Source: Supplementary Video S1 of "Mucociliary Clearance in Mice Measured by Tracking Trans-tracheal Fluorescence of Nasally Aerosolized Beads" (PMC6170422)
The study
The authors develop a way to measure mucociliary clearance in mice. An anaesthetised mouse inhales aerosolised fluorescent beads through the nose, and the beads are then viewed through the wall of the closed, surgically exposed trachea.

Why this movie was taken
It is an example recording from a mouse given 1x beads (2% solids, 200 nm, yellow-green) in isotonic saline for 15 min, the longer of two aerosol times tested. Single panel, greyscale, dissecting microscope with a CCD camera; bright signal is bead fluorescence. Single beads are too small to resolve, so visible spots are groups of beads. The paper notes that tracheal rings can be faintly visible, some groups may be out of focus, and some bright areas can be reflections. Most mice were euthanised just before imaging and most were under isoflurane; neither is stated for this one. Strain C57Bl/6N. Scale bar 500 µm (seen in the last frame). No clock; frame interval and head-tail orientation not stated.

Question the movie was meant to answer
How do bead groups in the trachea behave over time after a 15 min aerosol: do they move, and if so in what direction, along what paths and how fast?

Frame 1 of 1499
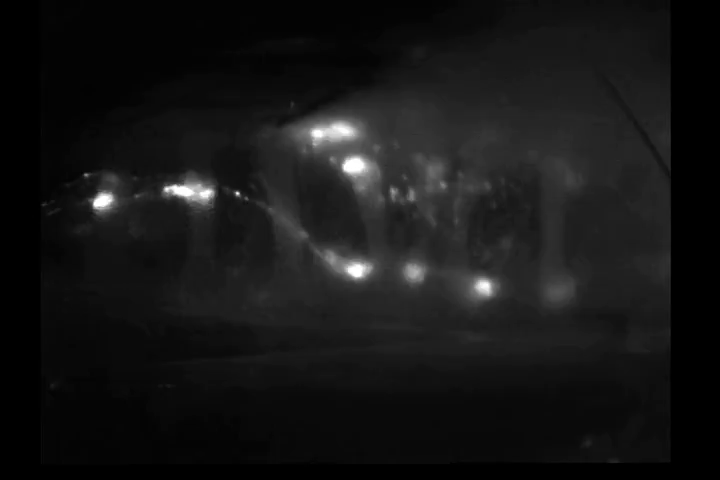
The airway lining of this mouse trachea is a self-clearing surface. Ciliated cells beat in a thin watery layer, while secretory cells, mostly club cells in healthy mice, supply mucins that trap particles. Coordinated beating normally carries this material toward the larynx to be swallowed. Cilia run on their own ATP, so clearance can outlast breathing and even, for a while, the animal's death. The inhaled beads act as passive tracers: their movement will report whether transport is working, and whether it is a uniform sheet or confined to particular routes.

At this moment the beads are already unevenly distributed, gathered into a few intense groups with fainter specks between them. Several groups are aligned along the tracheal axis, and a thin, curving trail of bead signal runs obliquely into one of them. This suggests beads collected in mucus strands or along a preferred path, though uneven deposition or pooled liquid could look similar. Pale bands crossing the airway are probably the cartilage rings or the tissue between them, seen through the wall; some hazy groups may lie out of focus. A single frame cannot show whether anything is moving, and the direction toward the head is unknown.

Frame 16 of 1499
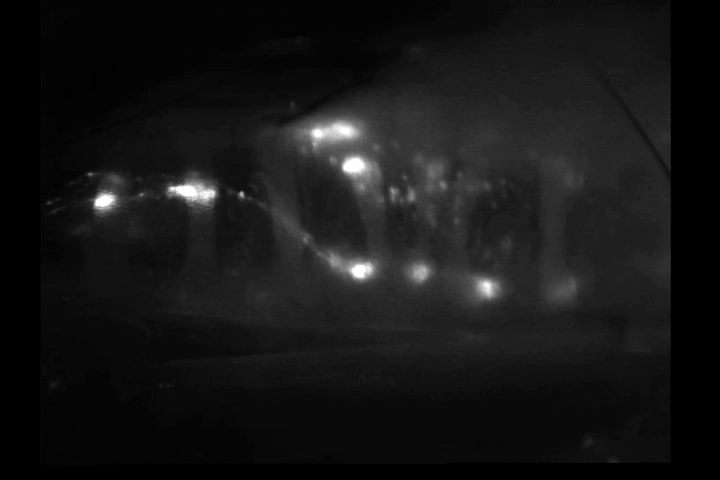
The airway lining is carrying beads along its length, but only along part of its surface. The groups strung along the curving trail, and the row continuing beyond its end, all creep the same way along the tracheal axis, from the trail toward the row. Each advances steadily by only a fraction of its own width, and faint specks within the trail shift too. Meanwhile the ring bands, the lower of the two intense groups beside the row and most of the scattered specks near it stay put, so tissue drift does not explain the movement. The upper intense group is not wholly still: its front edges the same way, about as little as the hindmost trail group, while its rear holds.

Coordinated ciliary beating probably drives this, moving beads held in mucus or surface liquid along a preferred path; slow drainage of liquid is not yet excluded. The groups keep their form and order, consistent with cohesive clumps, but not quite the same pace: the third from the front already covers more ground than its neighbours. The stationary beads may lie on poorly ciliated patches or in anchored mucus, or some may be reflections. The movement is probably headward, but the orientation is not stated.

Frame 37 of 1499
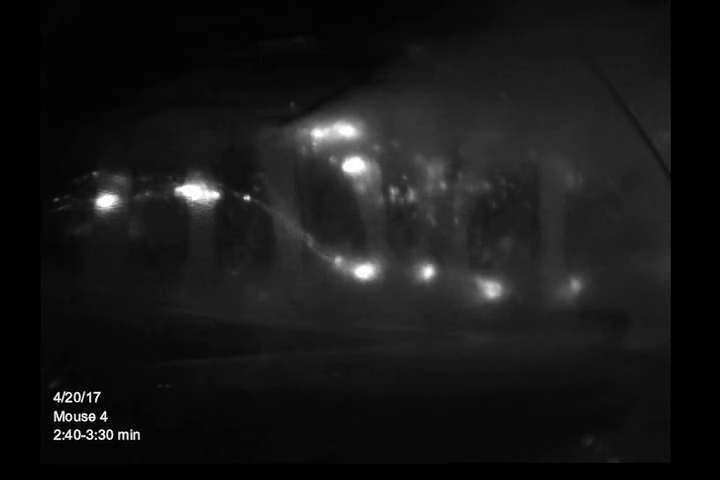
The airway lining keeps transporting beads along the same route, but not at one speed. Every group on the curving trail and in the row beyond it advances steadily the same way. The hindmost group moves least, while the leading group and the third from the front move most, so some gaps widen and the one ahead of that third group narrows. Cilia density, beat strength or mucus drag probably varies along the route, leaving each clump to move at its local rate. The leading group also becomes more compact as it clears a pale band, probably because that part of the wall scatters its light.

The lower of the two intense groups beside the row, and most specks near it, remain fixed, while the front of the upper one edges forward again and its rear holds, suggesting partial anchoring. If the on-screen label, 2:40-3:30 min, spans the whole recording, playback is near real time and this interval lasts about 0.7 s. Steady motion that soon fits ciliary transport, though drainage remains possible.

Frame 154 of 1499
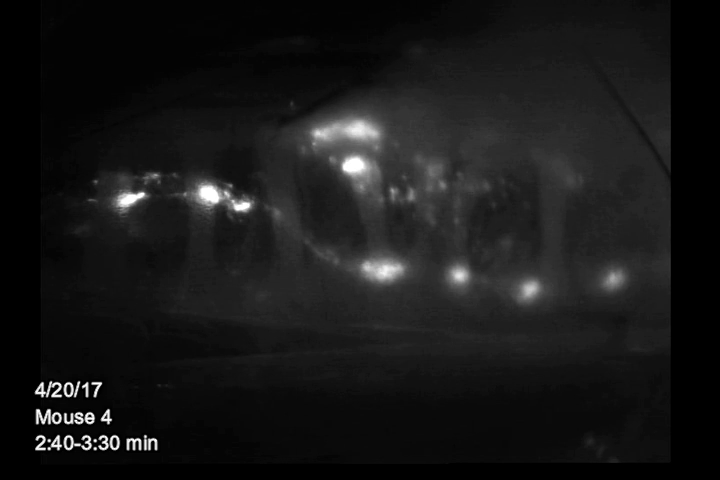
Cilia along the same route keep carrying beads in one direction, and the flow now pulls some mucus-like clumps apart. On the incoming part of the trail, the second group's main mass lags while its front portion separates and starts down the oblique stretch, following a faster speck. The group behind it advances more than this lagging mass, which corrects my note that the hindmost is always slowest: speed depends on local conditions, not simply on order along the route. Beyond the trail, the front two groups move furthest and at nearly equal speed, so the spacing between them holds while gaps behind them widen. The group at the trail's end looks longer and dimmer, perhaps spreading, although scattering by the pale band it is crossing could contribute.

Beside this route, the upper intense group stretches forward while its rear stays fixed, which supports partial anchoring, probably by adherent mucus or weakly beating cilia. The lower one remains still. Sustained movement past stationary neighbours favours ciliary transport, without excluding drainage.

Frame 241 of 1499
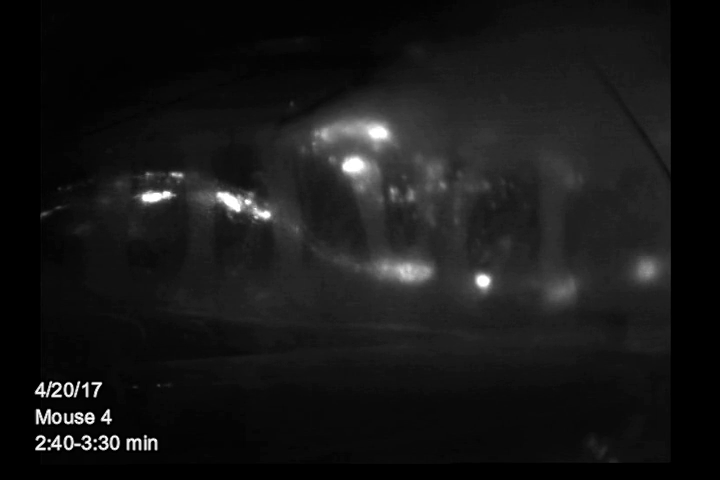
Ciliary transport, still the likeliest driver, continues along the same curved route. More bead streaks enter behind the trail, so material is being delivered from further along the airway. The front two groups again travel about equally far and furthest; those behind cover somewhat less. The second trail group's main mass now keeps pace with the portion ahead of it, so the separation I described has not continued; the two remain a loose chain, perhaps joined by mucus.

The wall changes how these clumps look: the third group from the front sharpens as it leaves a pale band, while the one ahead blurs on entering the next. This supports scattering by the band. The group at the trail's end, however, stays long and diffuse after clearing its band and trails a faint tail, so it is probably truly being drawn out by uneven flow.

Beside the route, the upper group's signal gathers at its advancing front while its rear dims but holds, suggesting slow release from a partly anchored patch. The lower group stays fixed.

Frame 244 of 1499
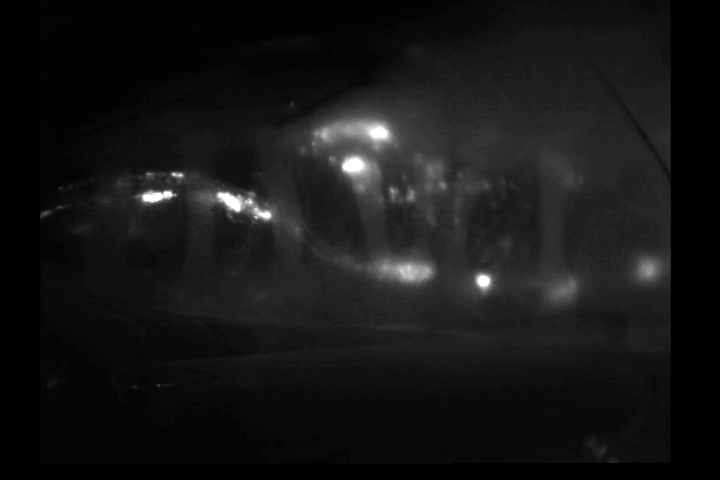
The airway lining has not visibly changed what it is doing. Over about 0.1 s, if playback is near real time, the groups on the trail and in the row beyond it keep their form and order, with any forward creep barely detectable. The anchored groups and scattered specks also hold their places. The faint patch far below the trail was uncovered when the caption disappeared, so it is not a new arrival of beads.

In other studies, mouse tracheal cilia typically beat around 10 to 20 times a second, so this interval probably spans only one or two strokes. Each stroke would nudge the overlying mucus or liquid only slightly, and the advance seen earlier would be the sum of many. The lack of any sudden jump fits that slow, continuous transport, but the interval is too short to separate it from drainage.

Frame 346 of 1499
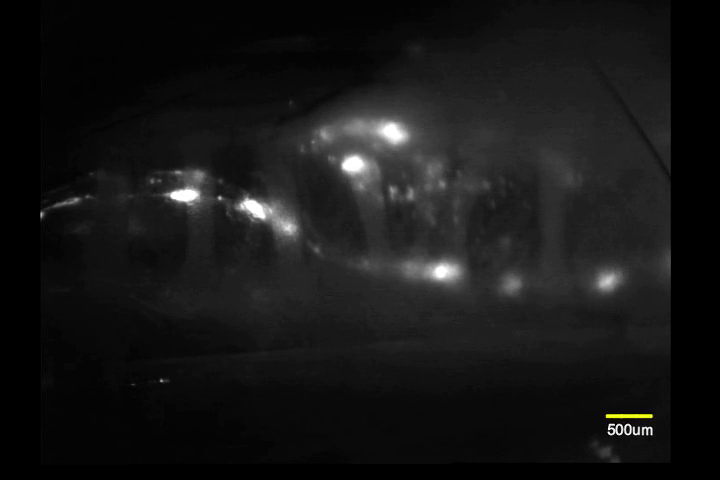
Cilia probably still drive this flow, and the 500 µm bar, at its full length, lets it be measured: most groups on the route advance about 200-240 µm, the second from the front about 330 µm. If playback is near real time (about 3.4 s), that is roughly 3.5-6 mm/min, at or above the average of about 3.3 mm/min reported for the wall of the mouse trachea (PMC8959816). The foremost group all but leaves the view as fresh streaks arrive behind, so the lining is both exporting and receiving beads. A speck descends the oblique stretch toward the row, supporting one continuous path.

The group at the trail's end now has a compact, bright head and faint tail, so I overstated its spreading; scattering by the wall probably caused much of the haze. The group ahead dims before reaching the next obvious band, perhaps from other wall tissue or focus.

Beside the route, the upper group's front creeps about 130 µm while its rear lags, and the lower group stays fixed. Transport therefore remains local, probably reflecting differences in ciliation or mucus attachment.

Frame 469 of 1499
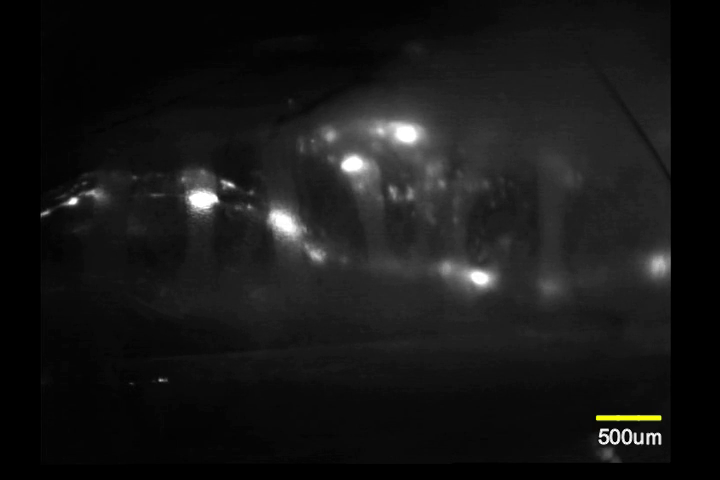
The airway lining keeps exporting beads at unequal speeds. Over about 4 s of near real-time playback, the incoming group behind the oblique stretch advances about 150 µm (2 mm/min), the clumps on that stretch and along the row about 250-300 µm, and the leader about 400 µm (6 mm/min). Several gaps widen again, probably because local ciliary drive or mucus drag differs.

Clumps repeatedly blur on entering pale bands and sharpen on leaving. The trail's-end group's haze thus resolves into a bright head and a small follower, strengthening the case for wall scattering rather than bead dispersal.

The leader veers sideways near the exit, so the route bends again. Beside it, the upper group comes apart: its main mass creeps on, its front by about 110 µm, while the beads at its original rear are left behind as a separate spot that moves only about 20 µm. That fits weak transport in this lane with a small patch still held by adhesion. The lower group stays anchored.

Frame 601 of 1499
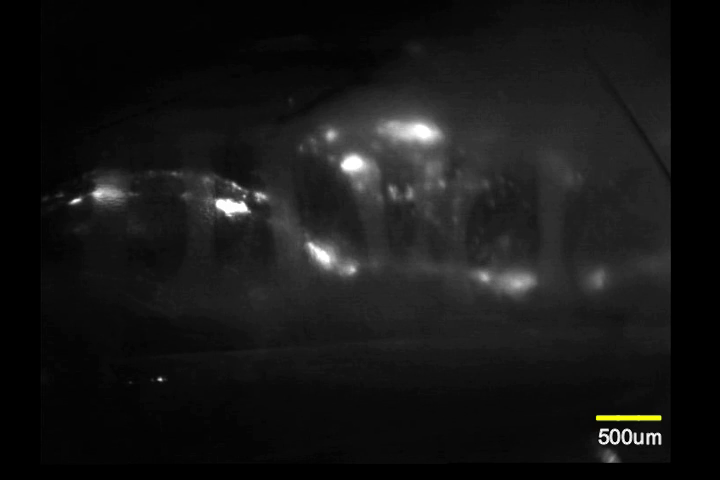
The airway lining is still clearing beads along a fixed route. The former leader has left the view, and the next group is starting around the same bend, so the path seems set by the surface rather than by each clump. Behind, specks and the incoming group travel on separate strands that converge on the oblique stretch, the specks covering about 250 µm and the incoming group about 200, as more beads arrive.

If playback is near real time (about 4.4 s), the main row clump moves near 4 mm/min and the new leader near 5. On the oblique stretch the larger clump makes about 5 and gains on the smaller one ahead, at about 4, so gaps can close as well as widen. This probably reflects local differences in ciliary drive or mucus drag, though sharpening as it leaves a pale band may exaggerate the catch-up.

Beside the route, the upper group now travels as a unit: its front creeps about 120 µm and its rear about 100. The spot it left behind stays put, as does the lower group. This persistent contrast fits local ciliary transport, but does not exclude drainage.

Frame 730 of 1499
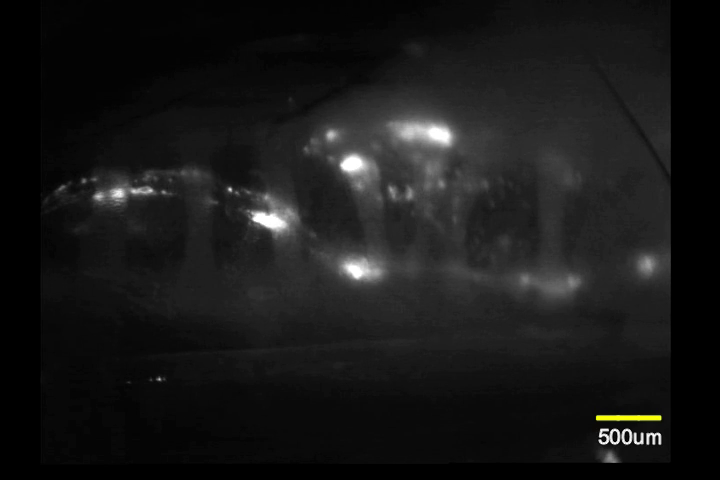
The surface appears to set each clump's speed as well as its path. The incoming group, which earlier crept at 2-3 mm/min, advances about 330 µm as it starts down the oblique stretch (about 4.5 mm/min, if playback is near real time), so ciliary drive is probably stronger, or mucus drag lower, along this part. The larger clump, which made about 5 there, slows to about 4 as it reaches the bottom, yet still gains slightly on the smaller one ahead, and the two nearly merge. Catch-up is therefore likely real, although the band they are entering blurs the boundary.

The leader moves about 400 µm around the exit bend its predecessor took, opposite in sense to the oblique stretch. Such a winding shared route fits organised ciliary flow better than simple drainage, without excluding it. Fresh streaks still arrive behind.

Beside the route, the upper group's front creeps about 95 µm and its rear as far or slightly farther, so its main mass is now free along its whole length. The spot it left behind and the lower group stay anchored.

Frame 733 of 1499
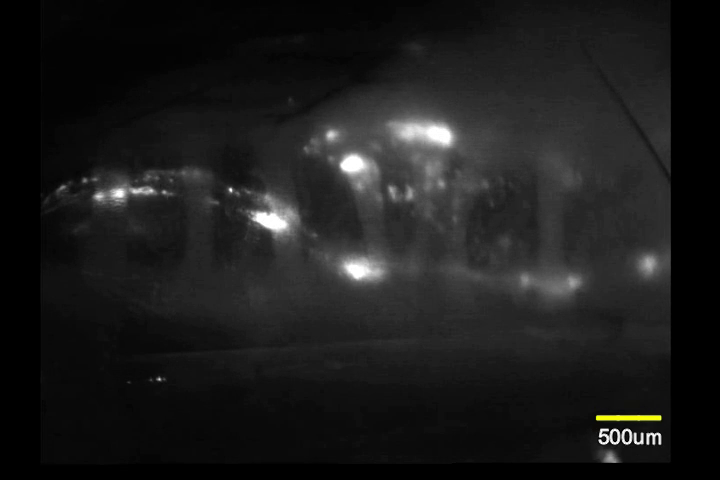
The airway lining shows no new behaviour over this interval of about 0.1 s, if playback is near real time. The whole field brightens at once by about a sixth, bare wall and anchored beads included, so this is a change in illumination or recording and not an arrival of beads. The clumps on the oblique stretch and along the row keep their form and order and advance by, at most, about 10 µm, too little to give reliable individual speeds. That is about what 4-6 mm/min predicts, so the flow has probably not stalled or surged. The larger clump and the smaller one ahead remain a bright head with a dimmer lobe, so their near-merger has not visibly progressed.

Beside the route, the upper and lower groups and the paired specks between them hold their places. For the upper group this is uninformative, because its slow creep would be undetectable over so short a time. The cilia have probably completed only a stroke or two, and nothing here newly separates ciliary transport from drainage.

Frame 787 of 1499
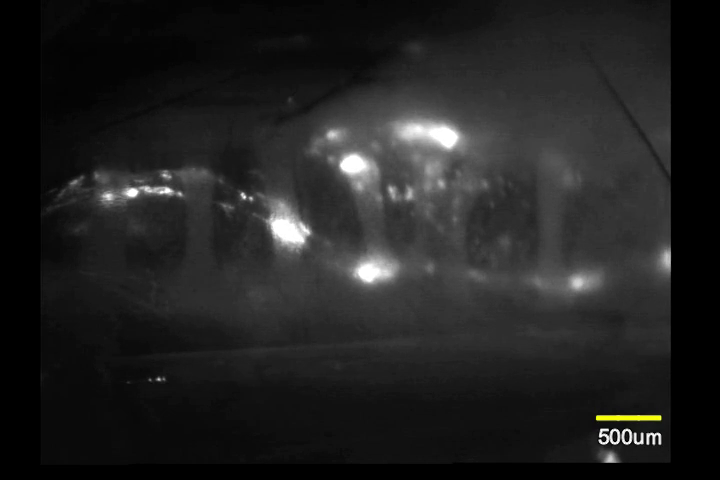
The surface still sets local speed, and the bottom of the oblique stretch, where the route bends into the row, now looks slow. The incoming group descends about 150 µm over 1.8 s of near real-time playback (roughly 5 mm/min), while the clump at the trail's end, turning into the row, covers only about 85 µm (just under 3 mm/min, down from about 4), so the gap between them closes. Cilia there may beat in less aligned directions, or mucus may drag more; this is a guess. The slowed clump's bright head and dimmer lobe advance together without merging further, so they may be linked by mucus.

The leader exits around the same bend, and specks feeding the oblique stretch move near 3.5 mm/min. The whole field goes on brightening, so brighter clumps here do not mean more beads. The pair behind the leader brightens beyond that as it emerges from a pale band, making its front's speed unreliable.

Beside the route, the upper group's front and rear both creep about 40 µm, so it still moves as a unit; the spot left behind it and the lower group remain anchored. Drainage is still not excluded.

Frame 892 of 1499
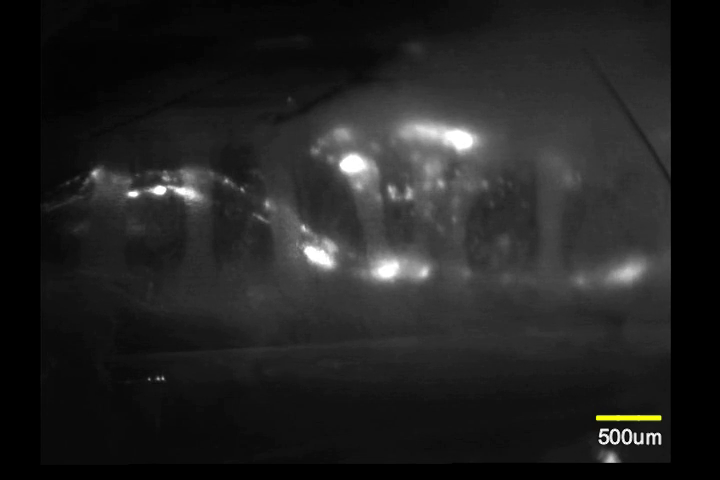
The bend from the oblique stretch into the row stays a slow zone. The incoming group descends about 300 µm over 3.5 s of near real-time playback (5 mm/min), while the bright head at the trail's end covers only about 150 µm (2.6 mm/min), so their gap keeps closing. Locally misaligned beating or greater mucus drag is my guess.

Contrary to my note that head and lobe advance together, the lobe now pulls ahead at about 4 mm/min, so any mucus link is probably stretching; its sharpening as it leaves a pale band may exaggerate this. The old leader has left, and its successor speeds along at about 6 mm/min and veers around the same bend, a third clump on that path. Specks feeding the route still move near 3.5 mm/min.

Beside the route, the upper group's front creeps about 120 µm and its rear roughly half that. The spot it left behind, still for more than 10 s just above the fixed lower group, now lets go and follows by about 70 µm, becoming fainter and broader. Its mucus attachment has probably given way, since its neighbours stay fixed. Drainage remains possible.

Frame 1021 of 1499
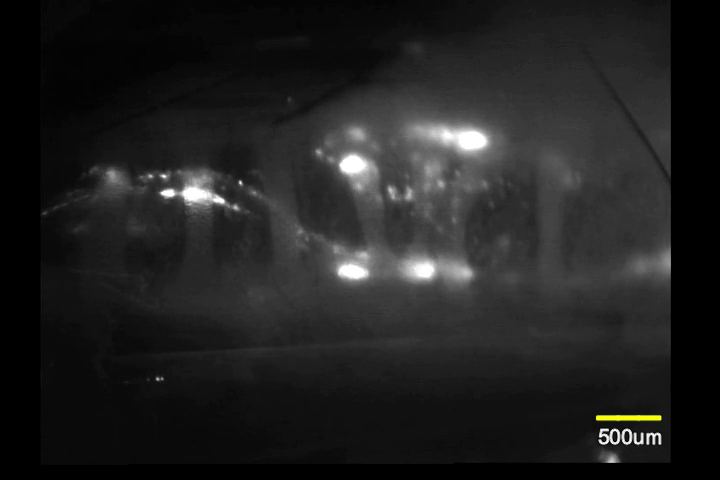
The mucosa moves the main row more uniformly now. Over 4.3 s of near real-time playback, the incoming group rounds the bend from the oblique stretch at about 4 mm/min (290 µm), while the bright head ahead recovers from 2.6 to nearly 4 mm/min as it moves beyond it. Their gap therefore stops closing, and the lobe, at just over 4, draws away only slightly. This fits a local slow zone at the bend, but the incoming group has slowed only a little and has not yet crossed the stretch where the head lagged, so the idea remains untested.

The leader is leaving around the same exit bend. Behind, a strand of clumps advances together at 3.5-4 mm/min, perhaps held in shared mucus; its brightening within a pale band shows that bands do not always blur.

Beside the route, the upper group's front and the faint patch above the fixed lower group both creep about 100 µm. Such neighbouring contrast favours local ciliary or adhesive differences, without excluding drainage.

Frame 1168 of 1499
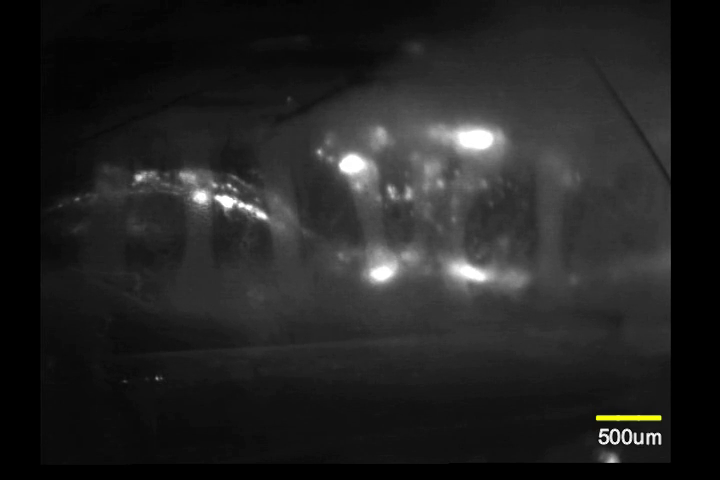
The mucosa again slows material at the bend, which is the test I was waiting for. Over 4.9 s of near real-time playback, the incoming group crosses the stretch where the bright head lagged, covering only about 220 µm (2.7 mm/min, down from 4). The head, now beyond it, moves at just over 4 mm/min and their gap widens. Yet a faint cluster overtakes the slowed group on its inner side at roughly 4.5 mm/min. The slow zone is therefore either narrow or felt mainly by large clumps, whose mucus probably drags more.

The strand feeding the oblique stretch still advances as a unit, but nearer 3 mm/min. The lobe ahead of the head sharpens, then hazes before reaching the next band, so the band alone cannot explain its blur; focus or real spreading could.

Beside the route, the upper group's front gains only about 50 µm while its dim rear catches up, consistent with the rear letting go. The faint patch quickens to about 2 mm/min past the still-fixed lower group. Such adjacent lanes at different speeds fit ciliary transport better than drainage, without excluding it.

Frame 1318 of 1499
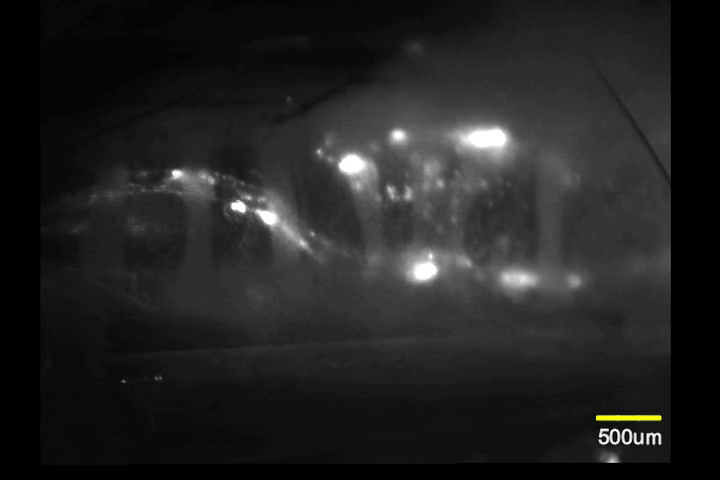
The mucosa lets the incoming group speed up again beyond the bend: over 5 s of near real-time playback it covers about 320 µm (nearly 4 mm/min, up from 2.7). The bright head recovered in the same way, so the slow zone seems to belong to the surface rather than to one clump. The faint cluster on its inner side still outruns it at about 5 mm/min. Further along, the head moves at about 4.5 and the lobe at over 5, reopening their gap.

The strand I described as a unit mostly remains one: its two bright clumps both advance about 325-335 µm (nearly 4 mm/min), so the gap between them stays near 200 µm. Only its diffuse front, descending the oblique stretch, draws ahead a little, by some 40 µm. Stronger ciliary drive downslope could begin to stretch mucus this way.

Beside the route, the faint patch sharpens into a compact spot and creeps about 130 µm, and the upper group's core about 80 µm as its rear fades. The lower group stays anchored. This again favours ciliary transport with local adhesion, without excluding drainage.

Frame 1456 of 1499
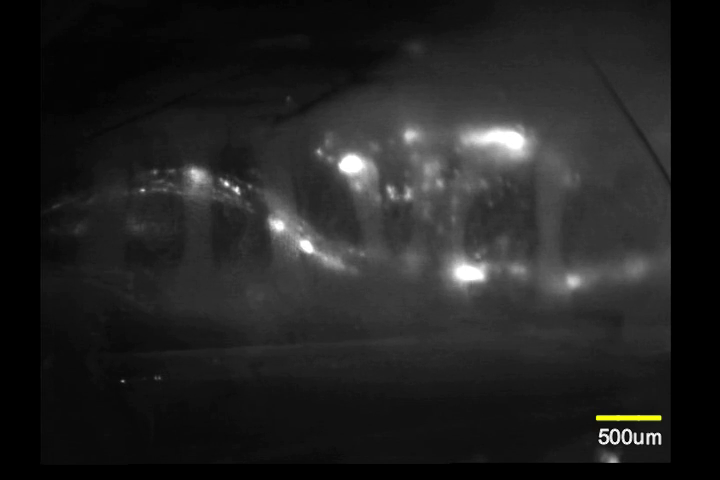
The surface keeps assigning speeds by place. Over 4.6 s of near real-time playback, the next large clump behind the strand creeps toward the oblique stretch at about 2 mm/min, much as the incoming group once did there, while specks just ahead make about 2.5-3. Downslope, the strand's rear clump reaches just over 4 and the next nearly 5, so the gap between them widens from about 200 to 245 µm. Its diffuse front is slower, under 4, nearing the bend, so the clump behind closes on it; it may be bunching in the slow zone.

Beyond the bend, the incoming group quickens to about 4.3 mm/min, its faint neighbour and the head to about 5. The lobe, near 6, follows earlier leaders around the exit bend. Local ciliary drive probably strengthens along the row.

Beside the route, the upper group's front advances about 140 µm and curves toward the row while its rear follows by some 70-110 µm, so the main mass stretches a little but is no longer held. The spot left behind creeps about 90 µm and the lower group stays fixed. The repeated path favours ciliary transport, without excluding drainage.

